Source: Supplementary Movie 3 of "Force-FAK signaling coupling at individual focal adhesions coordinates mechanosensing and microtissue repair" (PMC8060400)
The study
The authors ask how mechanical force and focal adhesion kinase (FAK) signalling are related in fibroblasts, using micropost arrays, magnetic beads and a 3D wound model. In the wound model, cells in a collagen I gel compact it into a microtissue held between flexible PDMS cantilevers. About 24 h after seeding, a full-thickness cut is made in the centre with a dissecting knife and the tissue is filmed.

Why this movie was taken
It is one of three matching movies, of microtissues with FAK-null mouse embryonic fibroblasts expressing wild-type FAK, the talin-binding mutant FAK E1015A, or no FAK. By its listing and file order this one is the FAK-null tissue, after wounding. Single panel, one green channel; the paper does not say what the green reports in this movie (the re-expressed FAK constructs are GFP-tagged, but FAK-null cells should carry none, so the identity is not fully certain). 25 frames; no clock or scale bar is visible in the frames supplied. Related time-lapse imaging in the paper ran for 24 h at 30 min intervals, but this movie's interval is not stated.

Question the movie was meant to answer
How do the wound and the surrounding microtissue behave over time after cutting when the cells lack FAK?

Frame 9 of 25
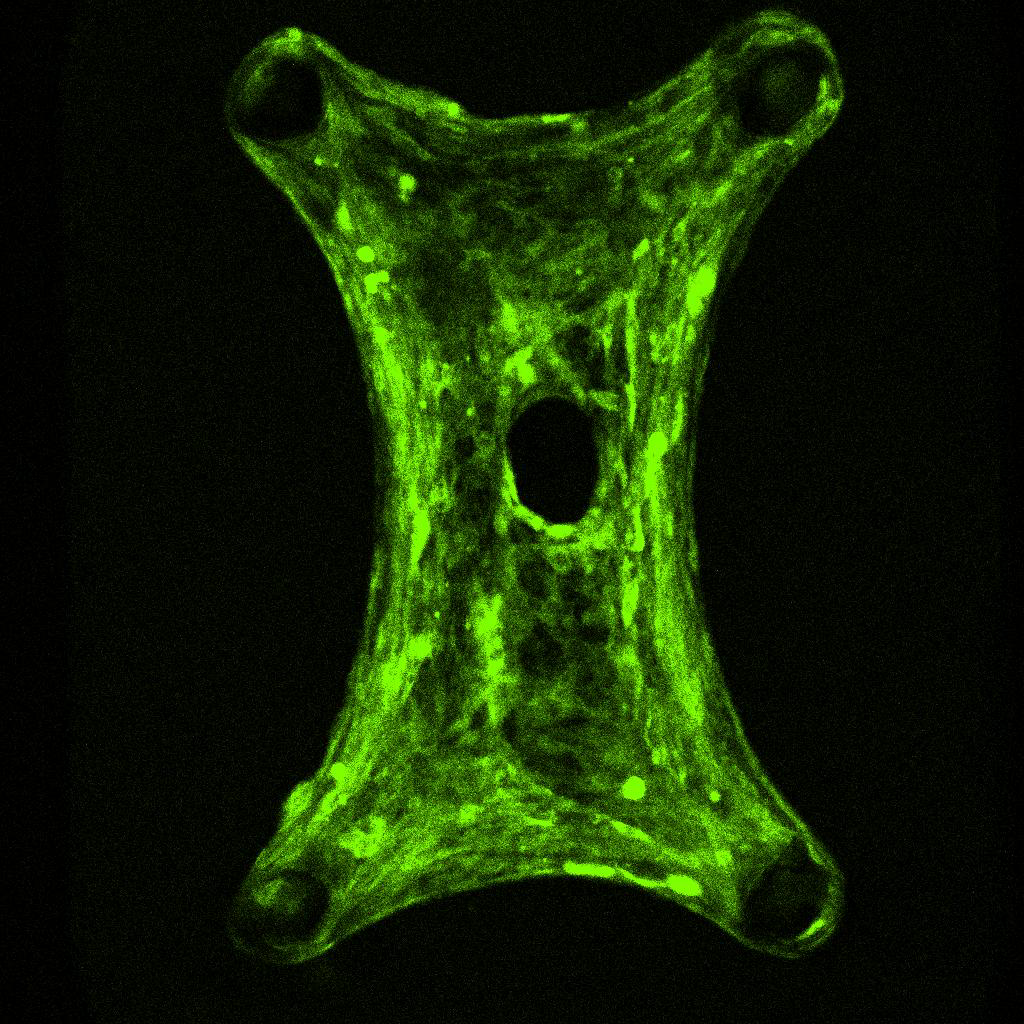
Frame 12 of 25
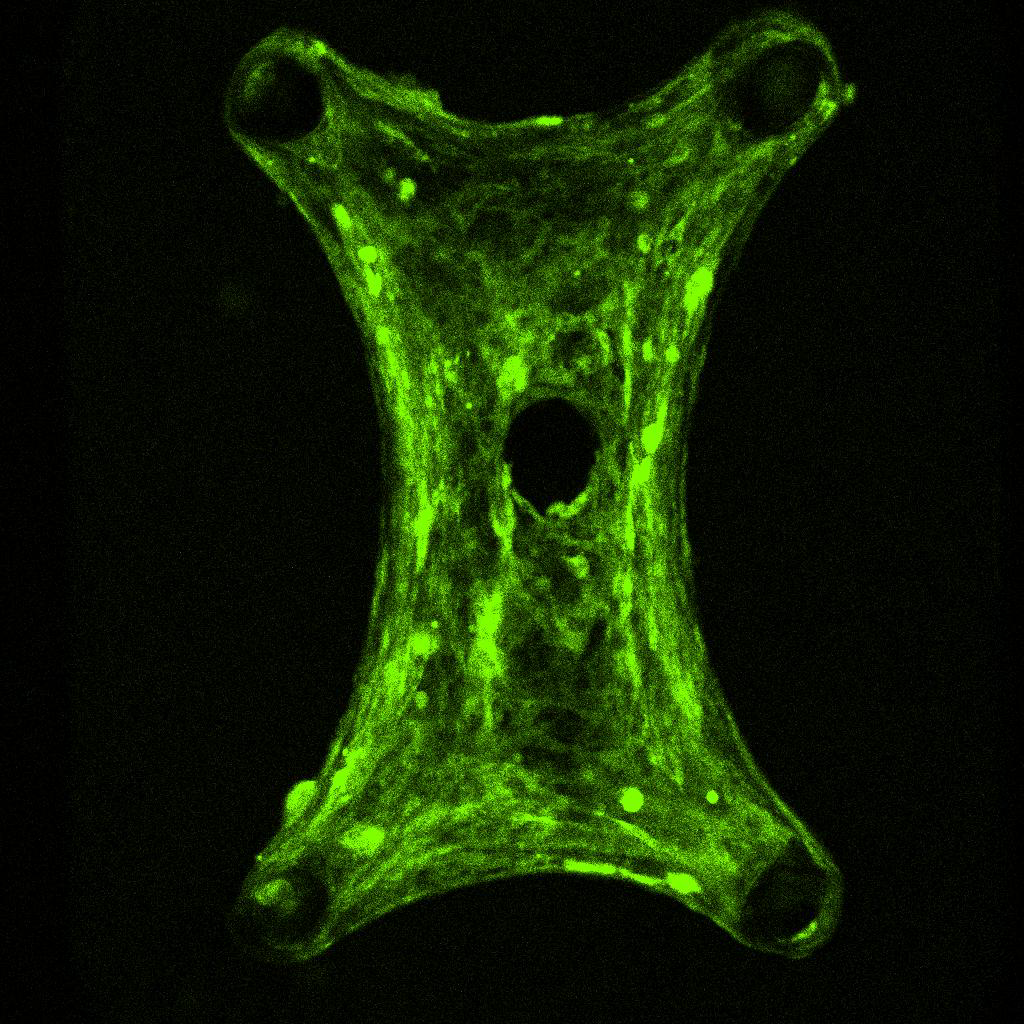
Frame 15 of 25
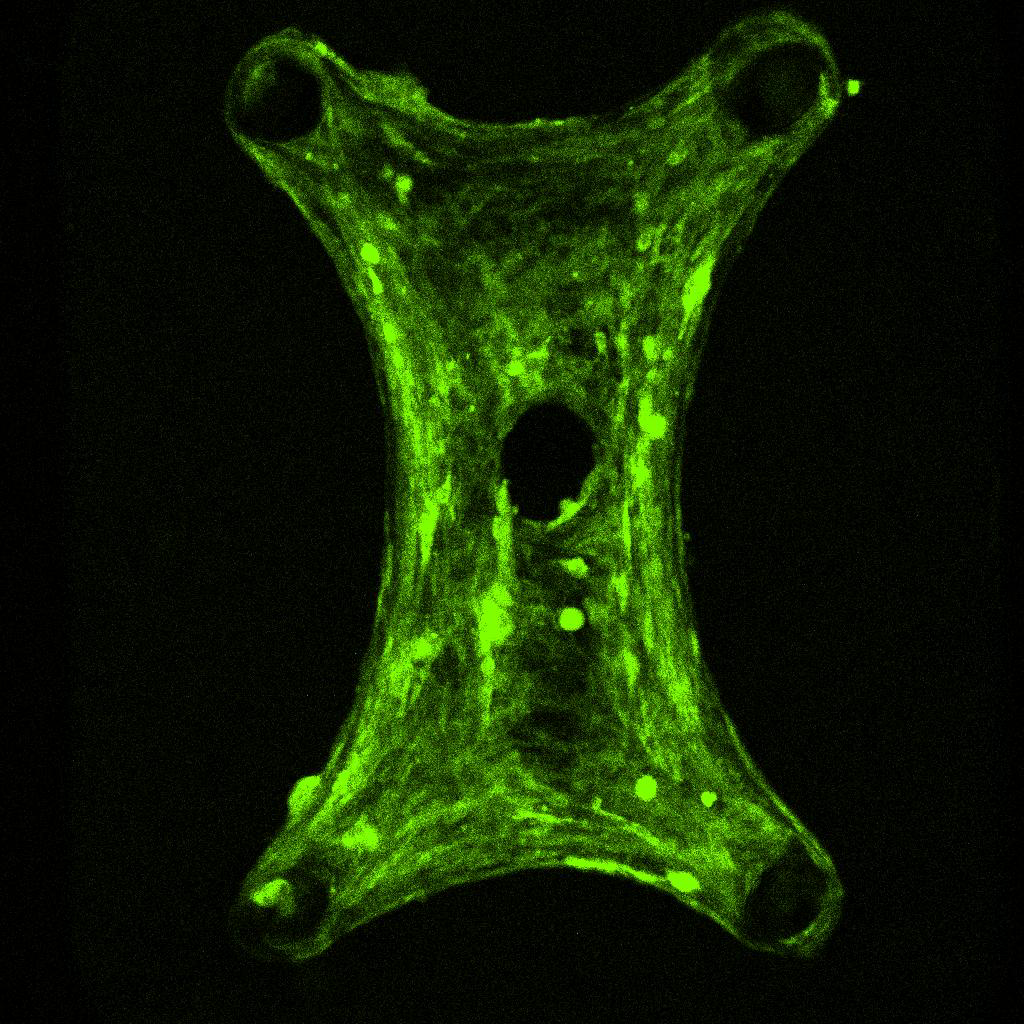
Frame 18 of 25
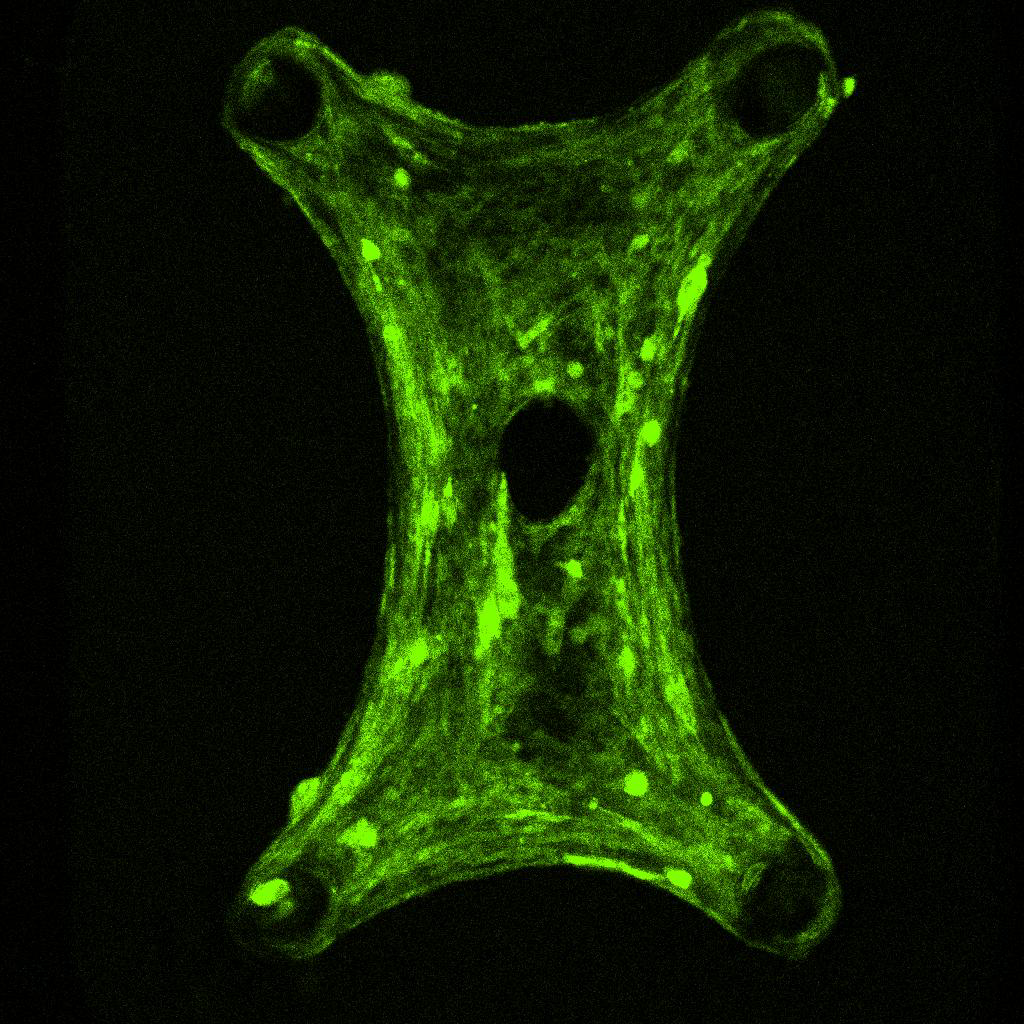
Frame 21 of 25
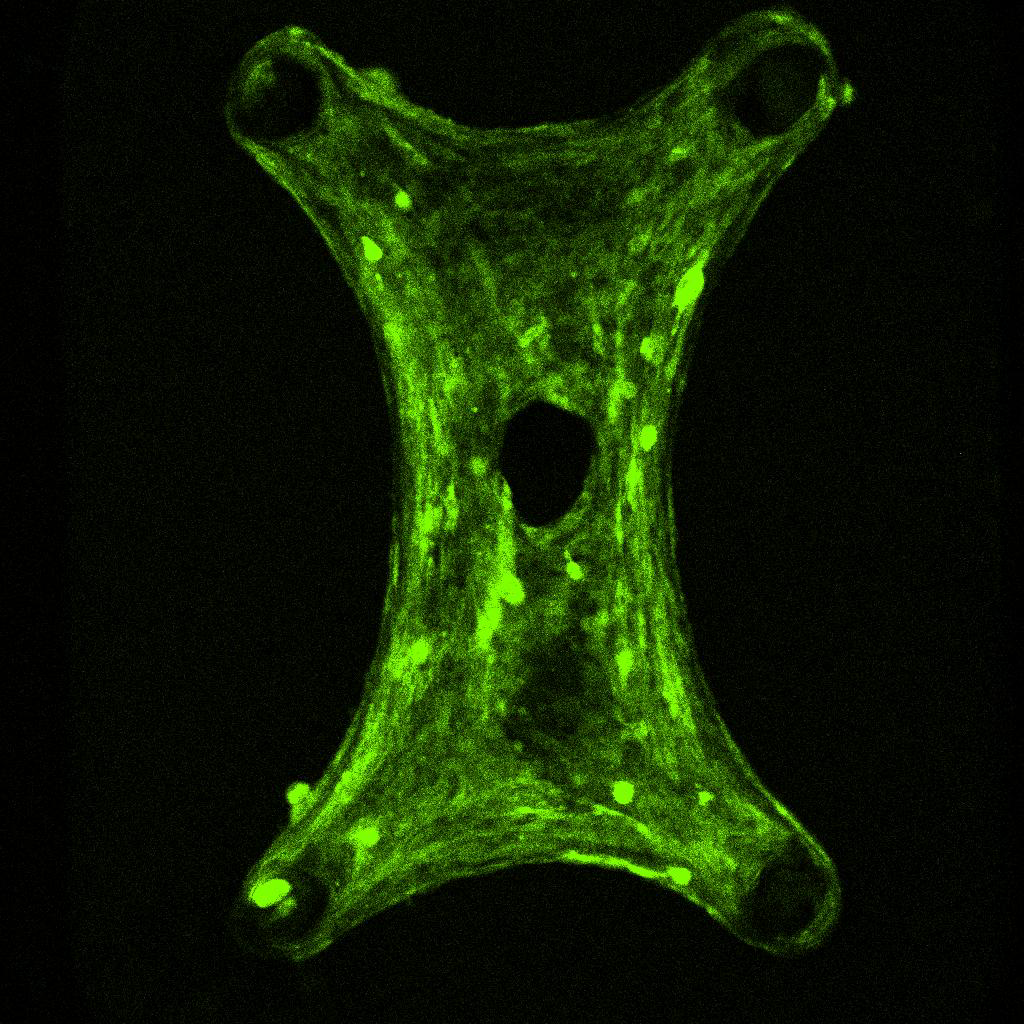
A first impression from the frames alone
The wound reopens while the tissue keeps contracting. Seen: the gap is smallest near frame 12, then enlarges by nearly a fifth by frames 19-20, while the waist keeps narrowing and the posts barely move. Part of it then closes again. Contraction and closure therefore separate, and at this stage change in opposite directions. Inference: as the bands tighten, axial tension at the gap ends may exceed inward pull at the rim, so contractility without FAK could hold the hole open. Simple exhaustion of closure predicts a plateau, not reversible enlargement.

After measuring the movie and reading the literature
A wound edge advances, then slips back
In one tissue of fibroblasts lacking FAK, the wound hole regrew by 18% while the tissue waist kept narrowing, mostly because the edge at one end of the hole had advanced and then fell back; why it fell back was not tested.

Not testable here: a second null tissue, z-depth, matrix, or any cut or drug. Cause and dependence on FAK are therefore untested. One event in one FAK-null tissue was measured.

The observation is real. The wound reaches a minimum of 6823 px at frame 12, grows to 8083 px at frame 19 (+18.5%), and returns to 7175 px by frame 25, at several fixed and brightness-scaled thresholds. Posts are nearly still to frame 19. The waist narrows from 296 to 276 px meanwhile.

The wound does not widen as a whole. Above y=480 its area changes by 4%; below, it nearly doubles. The preceding drop is in the same place: the lower pole loses 956 px in frames 10-12 and regains 1017 px in 12-19. Frames 10 and 20 are nearly equal. In close view a thin two-armed strand with a bright cell covers the pole by frame 12; at frame 13 one arm is a stub and the pole is lower. It then recedes slowly, and most of the area comes back in this slow part. I read it as a lost advance of rim cells; detachment is inference.

The first reader proposed axial tension. Tissue far above and below the gap does not separate; it moves slightly closer. The outer flanks move in 10 px each while rim tissue moves less, so thinning of the flanks takes up the narrowing. Narrowing continues while the gap re-closes, so it does not by itself set the direction. Against my reading, tissue just below the pole moves down 4.6 px, so local pulling may contribute up to about a quarter of the retreat.

Whole-gap reopening is seen in 0 of 2 other movies: E1015A rises by 2.5% at most, and WT fills its gap early. But E1015A does show a local rim retreat of 20 px, so slip-back at one point is not special to the null tissue.

The paper says null wounds keep constant area, while Fig. 5b plots null traces rising and falling by comparable or larger fractions: plotted, not discussed. The nearest study, PMC4799373, found that FAK inhibition hinders mainly the late phase, when rim cells build fibronectin into the gap. A late rim failure is thus expected in kind; what remains new is one view of a pole advancing and losing ground. This movie's large early closure and 30% waist narrowing differ from the paper's null averages, so it may be atypical.

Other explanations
(1) Tension opens the gap ends (about 20%, nearly all in a local form). For: flanks thin while the gap lengthens (major axis 102 to 118 px); tissue at 525-540 just below the pole moves down 4.6 px (SD 1.6), and at 540-560 2.4 px, so local pulling could supply up to about a quarter of the roughly 20 px retreat. Against the axial post-to-post form: tissue farther below moves up (-2.6 px at 630-680) and far above is still (-0.4 to -0.6), so the two ends do not separate; the region below the pole is compressed, not stretched. Waist narrowing continues at similar pace while the gap re-closes f19-f25. Flow near the upper pole is too noisy to judge (SD 3-6 px).
(2) Ordinary rim-cell traffic, rounding, division or death, without mechanical failure (about 15%). For: rounded rim cells at f10-f12 and f16; null cells are the fastest in the paper; E1015A shows a local retreat too.
(3) Focus, tilt, bleaching or threshold artefact (about 5%). Against; slight loss of rim sharpness at f11-f12 is for it; no z-stack.

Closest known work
Nearest: PMC4799373 (opened). Same wounded-microtissue model; first whole-tissue contraction, then rim cells tow fibronectin into the gap; FAK inhibitor PF-228 abolished closure, mainly hindering it from 8-10 h, at scaffolding onset. Same: the contraction phase works and the late rim phase fails when FAK is lost or inhibited. What is left as new: seeing one pole advance and then lose that advance; the passages read do not describe it. PMC10017124 (opened passages): gaps open for 4-6 h after laser injury during clearance of damaged tissue, then close; different time and cause. PMC8060400 (source, opened): fluctuating null traces in Fig. 5b. PMC4309897 (abstract only): epithelial closure over non-adherent gaps.

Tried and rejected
Bleaching, threshold and post drift as main cause: rejected; focus judged unlikely. Far-field axial stretch by patch matching (many low correlations, inconclusive) and dense flow: no separation; the same flow found 10 px inward motion of both outer flanks. Local motion below the pole: found, 4.6 px, partly against my reading. Whole-gap repeat in E1015A: none above 2.5%; local rim retreat: present, 20 px. Tissue-relative threshold 0.4 x median in WT picks up dim tissue, not used. The E1015A half of a check used a seed outside the hole and was replaced by a check.

